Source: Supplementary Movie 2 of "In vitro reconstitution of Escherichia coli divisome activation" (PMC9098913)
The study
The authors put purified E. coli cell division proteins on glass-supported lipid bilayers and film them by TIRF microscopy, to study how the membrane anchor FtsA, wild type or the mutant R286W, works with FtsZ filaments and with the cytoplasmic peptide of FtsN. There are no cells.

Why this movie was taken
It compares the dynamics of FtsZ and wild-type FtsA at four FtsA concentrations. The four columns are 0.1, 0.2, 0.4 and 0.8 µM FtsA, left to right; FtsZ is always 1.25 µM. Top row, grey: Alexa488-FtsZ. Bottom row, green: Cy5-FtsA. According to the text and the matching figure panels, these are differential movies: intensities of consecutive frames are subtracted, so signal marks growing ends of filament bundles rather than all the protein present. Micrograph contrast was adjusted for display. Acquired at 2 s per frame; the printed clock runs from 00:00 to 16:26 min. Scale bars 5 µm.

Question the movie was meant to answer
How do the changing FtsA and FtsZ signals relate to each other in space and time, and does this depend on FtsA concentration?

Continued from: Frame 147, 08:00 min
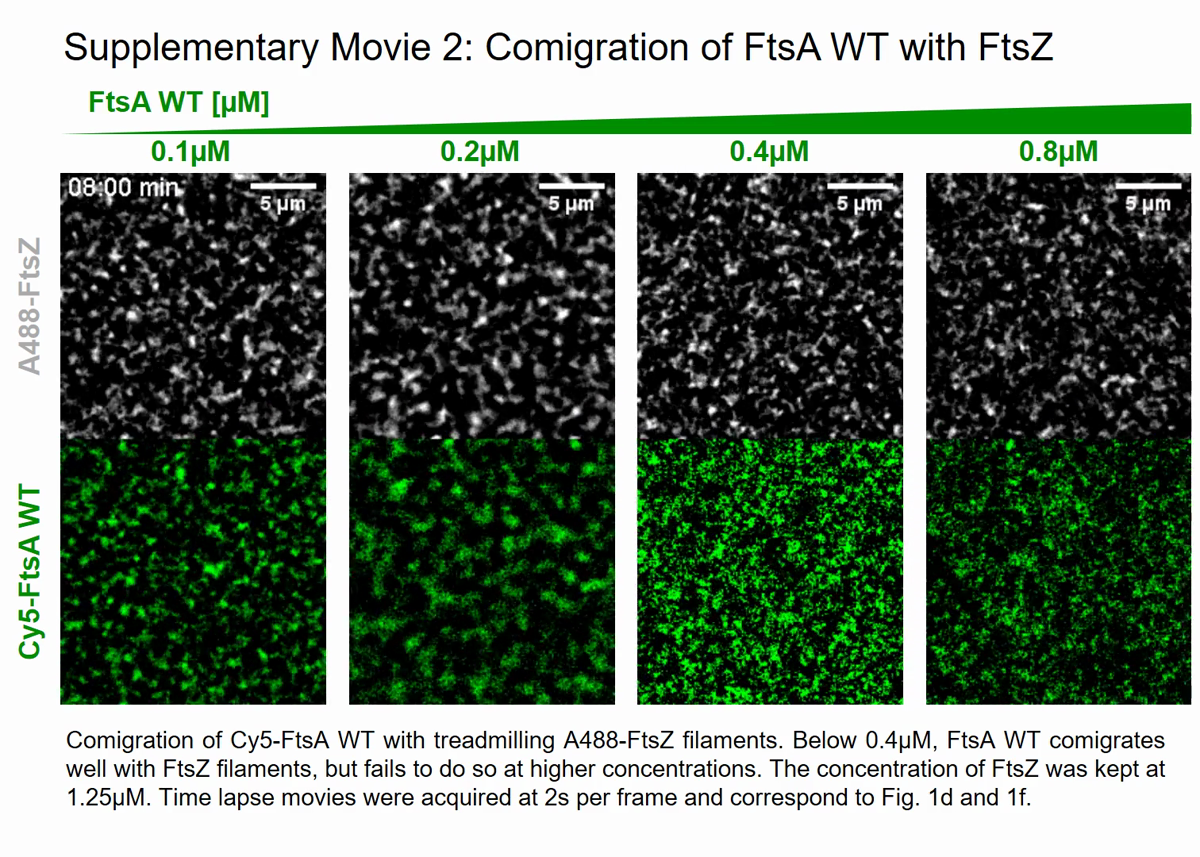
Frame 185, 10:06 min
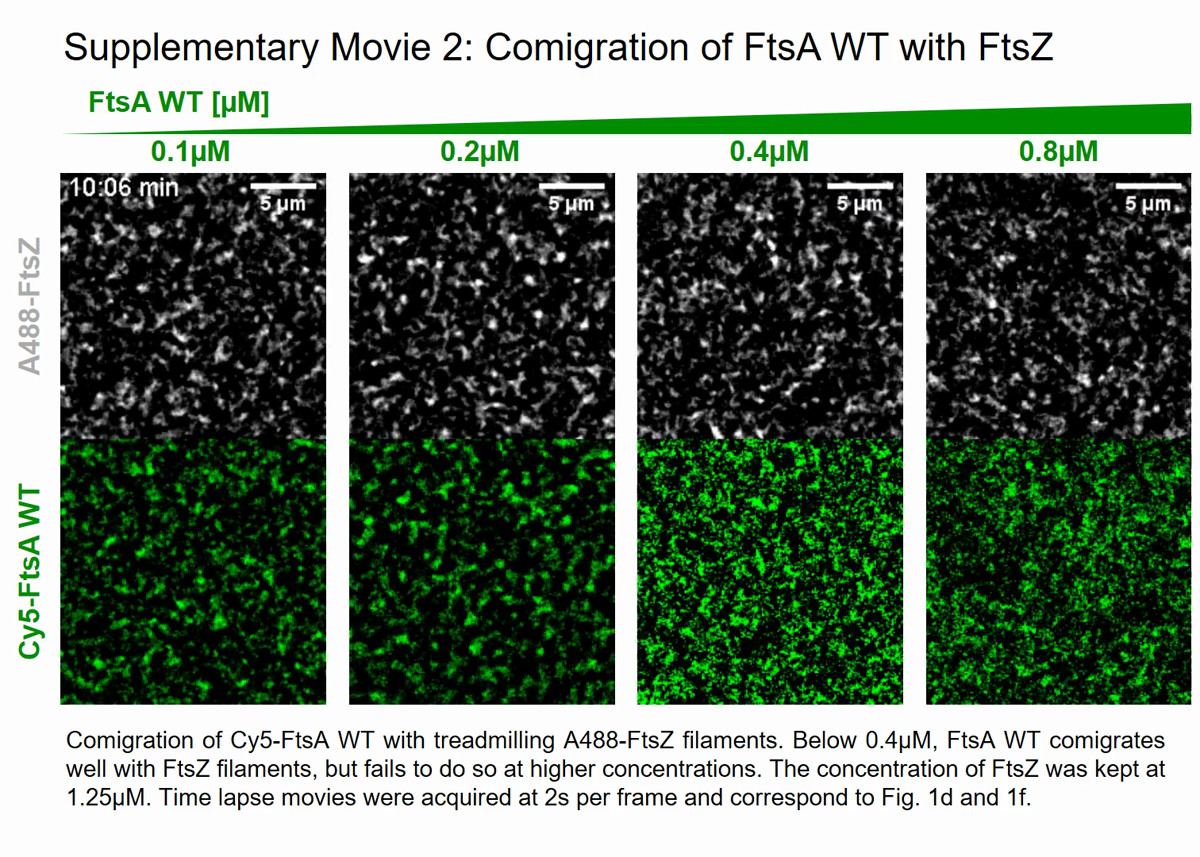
FtsZ keeps treadmilling on all four membranes, and the 0.2 µM membrane shows that its coupling to FtsA was never lost. Both proteins' gains there stay broad past 09:00 but are compact patches again by 10:06. This joint recovery supports the earlier reading of defocus, since FtsA that had let go of FtsZ would not broaden and sharpen with it. At 0.1 µM, FtsA's gains fluctuate and have dimmed only about 5% since the start, perhaps from bleaching; they remain discrete patches.

At 0.4 µM, FtsZ forms distinct growing strands by 10:06 while FtsA stays granular, correlating with them at only about 0.2. At 0.8 µM, FtsA's gains surge in broad zones around 09:04, weaken by 09:46 and partly return, without an FtsZ surge. The 09:04 surge again coincides with a slight brightening of the whole FtsA layer.

In *E. coli*, FtsZ outnumbers FtsA about three- to fivefold, at roughly 0.5 µM FtsA [PMC7527988]. Here coupling is strong at about 6:1 (0.2 µM) and poor at 3:1, so the cell's ratio lies between the two and may sit near the transition, although surface densities may differ.

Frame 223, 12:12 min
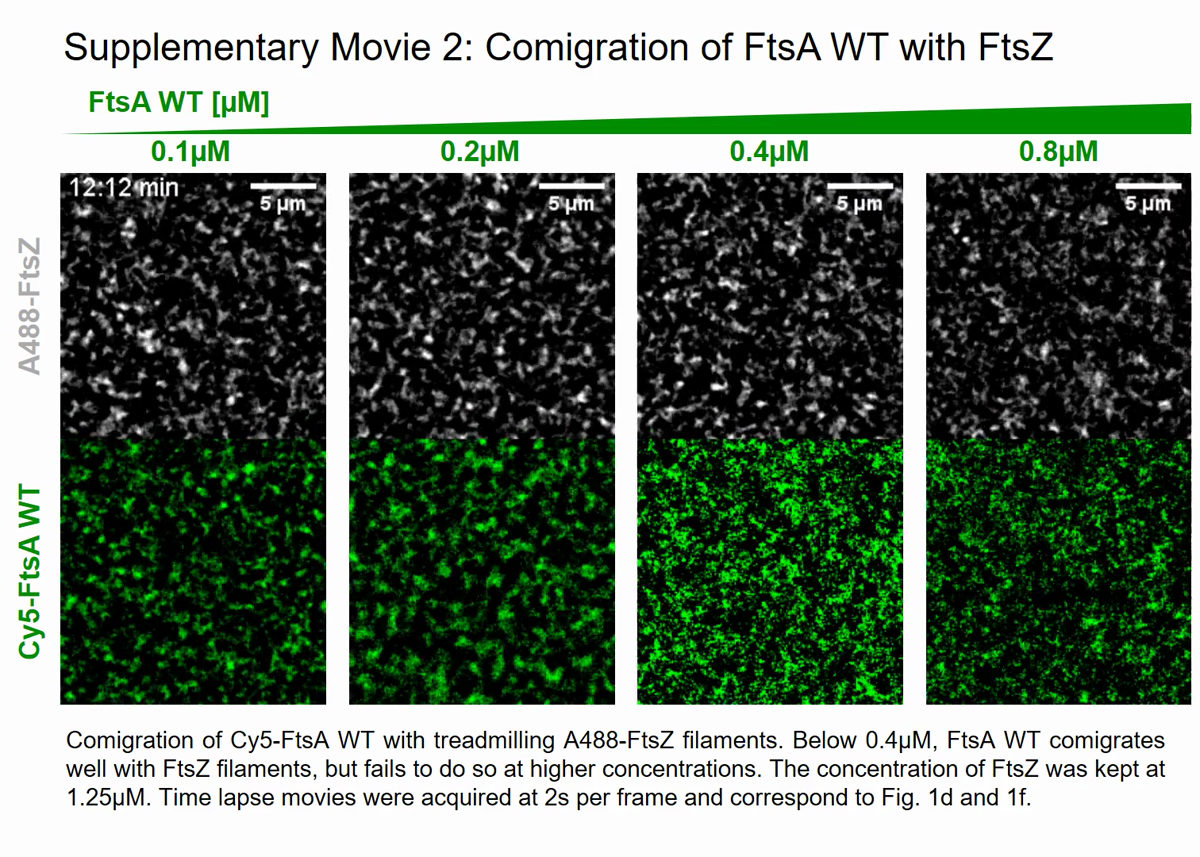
FtsZ keeps treadmilling on all four membranes after twelve minutes, with its growth patches and short strands still being replaced. Fuel is unlikely to be limiting: FtsZ typically hydrolyses a few GTP per subunit per minute, so 1.25 µM would have used under 0.1 mM by now, and such assays usually supply millimolar GTP.

At 0.1 µM, FtsA's gains remain small, discrete patches. At 0.2 µM they soften around 11:28 and are still broad at 12:12, although FtsZ's growth sites stay compact. Shared defocus therefore does not fully explain this broadening; a focus offset or noise in the FtsA channel probably does, because FtsA's patches still shift as far as FtsZ's and overlap them about as well as before.

At 0.4 µM, FtsA's grains sometimes clump, following FtsZ's strands only weakly. At 0.8 µM, FtsA's gains are strong at 10:26 and 10:50, when FtsZ's growth signal is if anything weaker, then fall, partly return at 11:52 and fall again. The FtsA layer brightens by about 0.3 to 0.5% at each rise and dims at the fall near 11:26. A change confined to the FtsA channel, such as its illumination, explains this more simply than FtsA binding in bursts.

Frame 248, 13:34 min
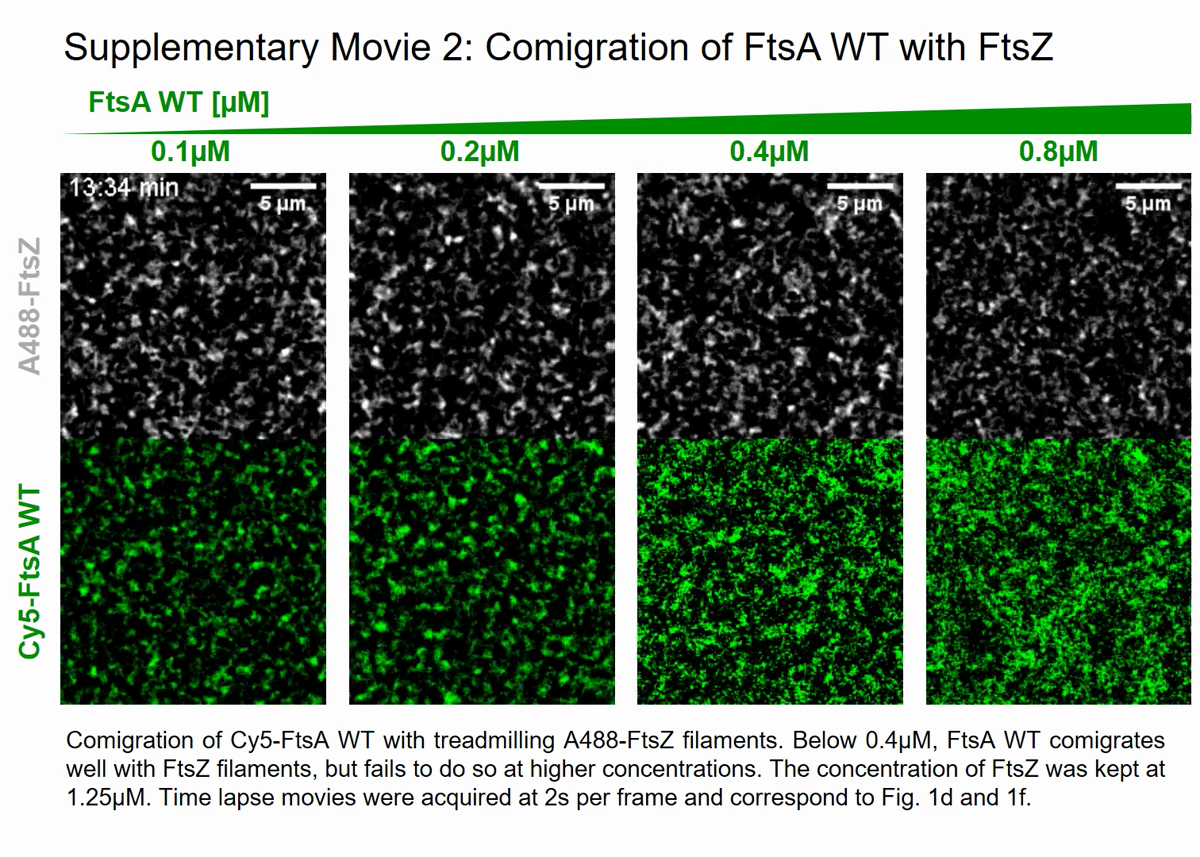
FtsZ keeps treadmilling on all four membranes, and at 0.2 µM FtsA returns to compact, FtsZ-sized patches by about 13:08 and keeps them to 13:34. The diffuse FtsA at 12:12 was therefore probably a passing focus offset in its channel rather than lasting loosening from FtsZ. At 0.1 µM, small FtsA patches keep being replaced. At 0.4 µM, FtsZ forms distinct growing strands around 13:20 while FtsA mostly clumps irregularly.

At 0.8 µM, FtsA's gains are modest at 13:08 and 13:20, then surge across nearly the whole field by 13:34, the strongest rise of the movie so far, although FtsZ's growth is fine and rather dim. Independent molecules are unlikely to bind in step over such an area within seconds. Unsubtracted, FtsA is a dense, nearly uniform layer, and at 13:34 it brightens by a little under 1% over about 97% of the field. So small a change looks like widespread gain only because the layer itself hardly moves. Uncoupling shows instead in the persistent mismatch between FtsA's pattern and FtsZ's.

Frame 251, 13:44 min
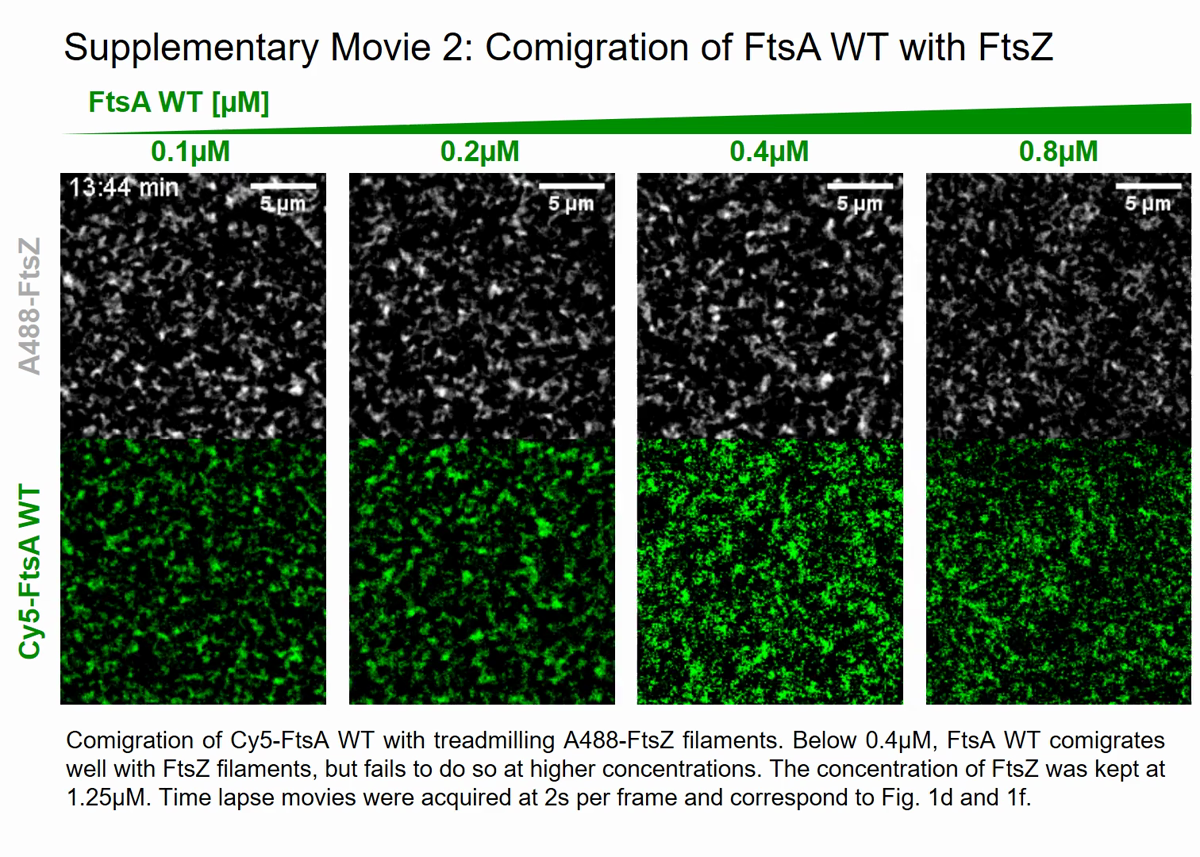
FtsZ keeps treadmilling on all four membranes, while the widespread FtsA gain at 0.8 µM dies away within about 10 s. It has already weakened by 13:38 and is patchy speckle by 13:44, with FtsZ's growth signal there staying fine and dim throughout. The FtsA layer stops brightening as the pulse ends, which fits a passing brightness change over a mostly static layer better than a wave of binding. A few FtsA clumps seem to keep gaining signal in place from 13:38 to 13:44, but each frame here compares moments about 7 s apart, so noise would linger as long; they are not evidence of local binding.

At 0.4 µM, FtsZ's strands rearrange while FtsA stays strongly granular and follows them only weakly, so its weak coupling is not simply a matter of faint signal. At 0.1 and 0.2 µM, both proteins' compact patches are replaced at a similar pace, consistent with FtsA still being recruited to newly added FtsZ tails.

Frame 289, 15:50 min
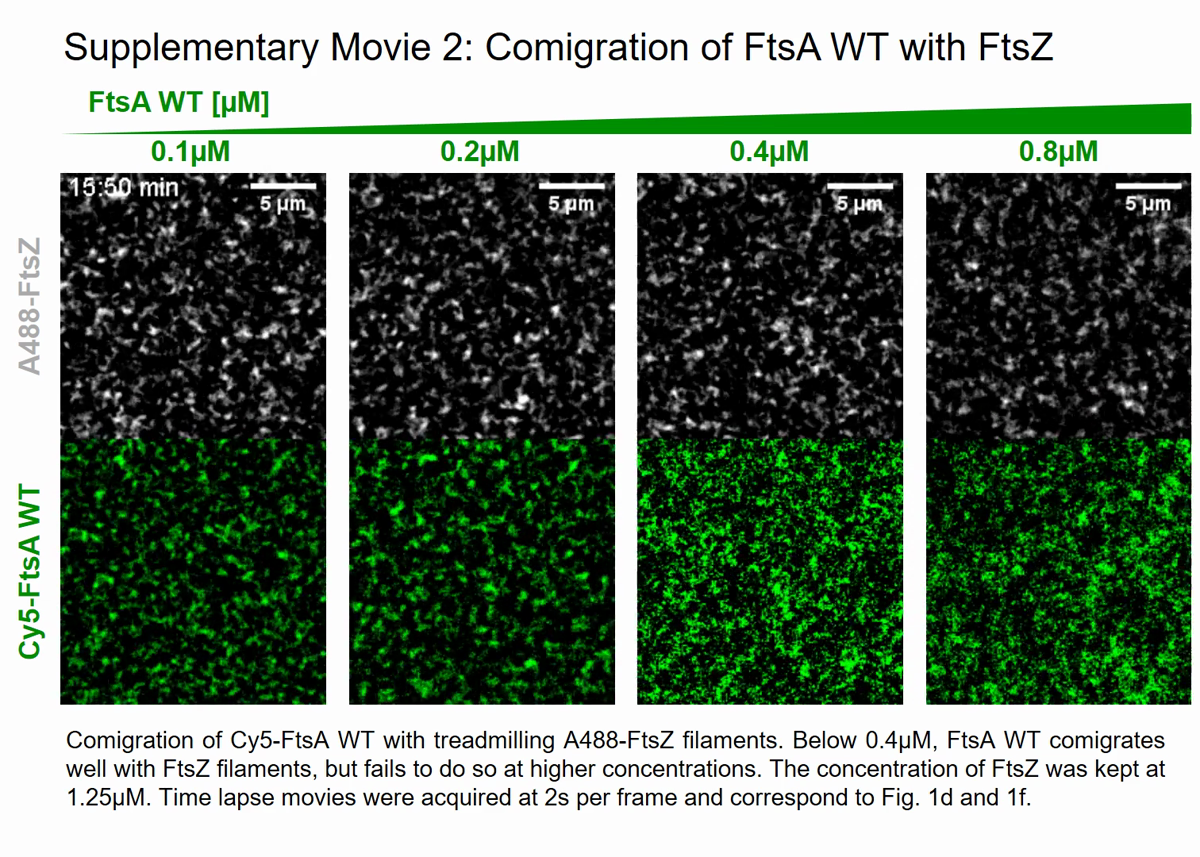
FtsZ keeps treadmilling on all four membranes, and FtsA's dependence on concentration still holds near the end of the movie. At 0.1 and 0.2 µM, FtsA's gains are renewed as compact, FtsZ-sized patches that shift as far as FtsZ's, so new filament tails probably still recruit it. At 0.4 µM, FtsZ grows as distinct strands around 14:46 and 15:06 while FtsA stays granular.

At 0.8 µM, FtsZ's growth signal resolves into clearer patches from about 15:30, probably through focus, but stays about a quarter dimmer than at the start. Its growth sites still advance at about 50 nm/s, so treadmilling is not shutting down. FtsA's gains are weakest around 15:23, then strengthen to 15:50, mostly toward one side of the field. FtsZ's growth is only slightly stronger on that side, and the FtsA layer is brightening over most of the field, so this again fits uneven brightening better than recruitment by filaments.

In other work, the R286W mutant self-associates less than wild type [PMC5832921]. If self-association holds FtsA back here, that mutant should follow FtsZ at higher concentrations, and in the authors' matching R286W movie it does, correlating with FtsZ at 0.7 to 0.8 at both 0.4 and 0.8 µM.

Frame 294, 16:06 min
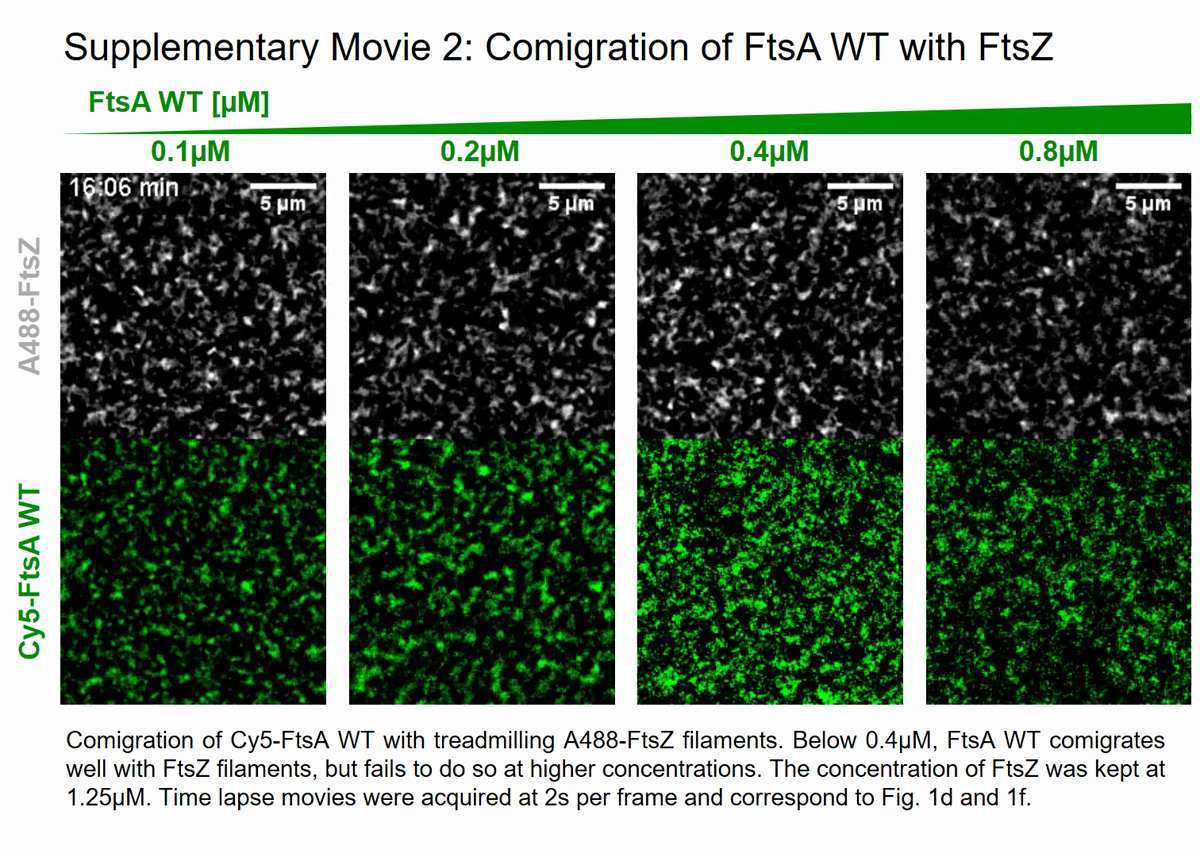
FtsZ keeps treadmilling on all four membranes, and at 0.8 µM FtsA its growth again fails to organise FtsA's gains. The one-sided FtsA gain seen at 15:50 weakens over several seconds, loses its bias by about 16:00 and stays weak speckle to 16:06, as its layer stops brightening. FtsZ, meanwhile, keeps growing on that side, with a cluster of patches around 16:00 to 16:02 and a short bright strand by 16:06, yet FtsA gains there no more than average. New FtsZ tails there probably recruit too little FtsA to stand out against what is already membrane-bound, although noise could hide a small contribution.

At 0.4 µM, FtsA stays strongly granular while FtsZ's patches and strands are replaced. At 0.1 µM, compact FtsA patches keep turning over. At 0.2 µM, some FtsA gains join into short curved streaks by 16:06, perhaps along neighbouring growing filaments, but slight defocus produced a similar look earlier.

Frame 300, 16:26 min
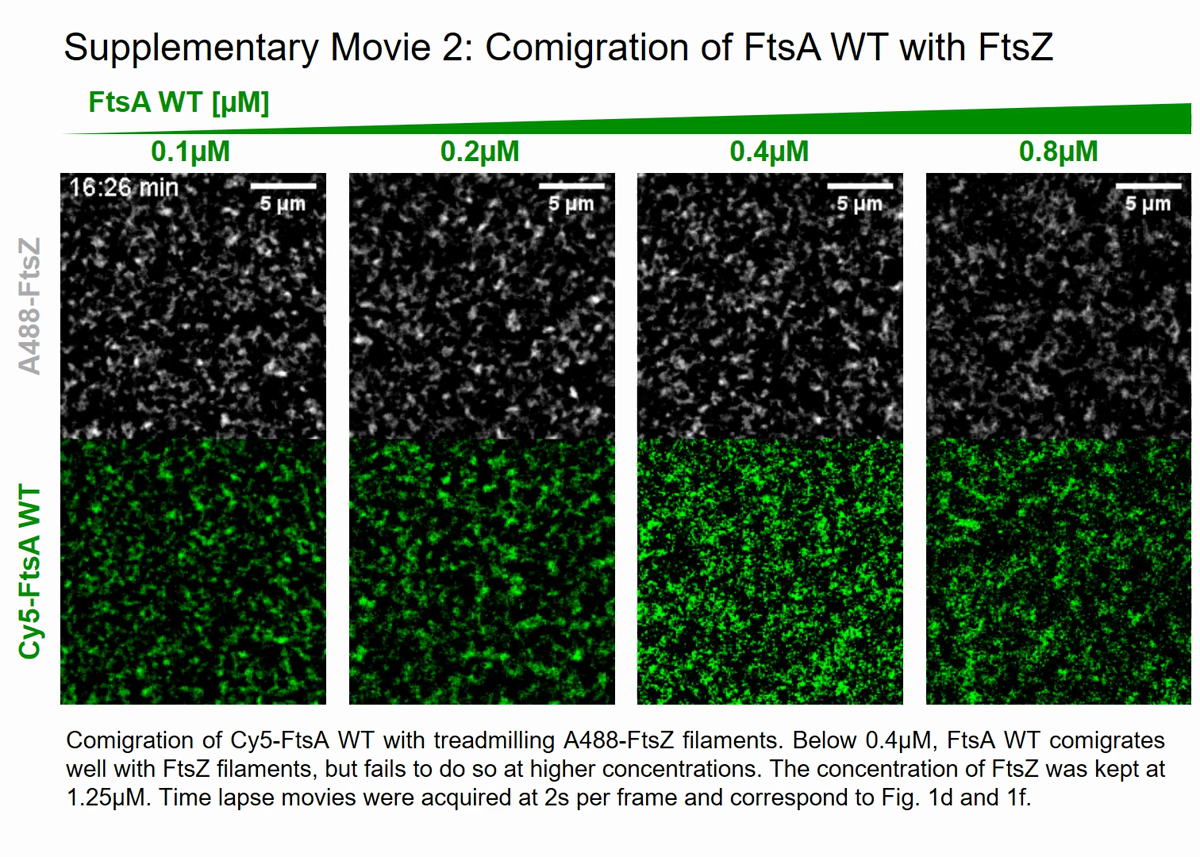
FtsZ is still treadmilling on all four membranes as the movie ends, and wild-type FtsA still follows its growth pattern closely only when scarce. At 0.2 µM, FtsA's curved streaks give way to patches within 20 s, so they were transient, not stable FtsA-lined bundles. At 0.1 µM, small FtsA patches keep being replaced.

At 0.4 µM, FtsA stays granular while FtsZ keeps forming patches and short strands. At 0.8 µM, FtsA's gains strengthen in broad zones around 16:16 to 16:22, again as the whole FtsA layer brightens slightly, leaving a few elongated clumps without clear FtsZ counterparts.

Both proteins look somewhat finer at 16:26 on several separate membranes, which probably reflects processing at the end of the movie, not a synchronous biological change.

Over sixteen minutes, FtsZ turnover tolerates excess FtsA, but FtsA loses most of its spatial link to FtsZ between 0.2 and 0.4 µM: near the end their patterns correlate at about 0.5 and 0.4 at 0.1 and 0.2 µM, but only 0.2 at 0.4 and 0.8 µM. Self-association could explain that, but this movie cannot test it.

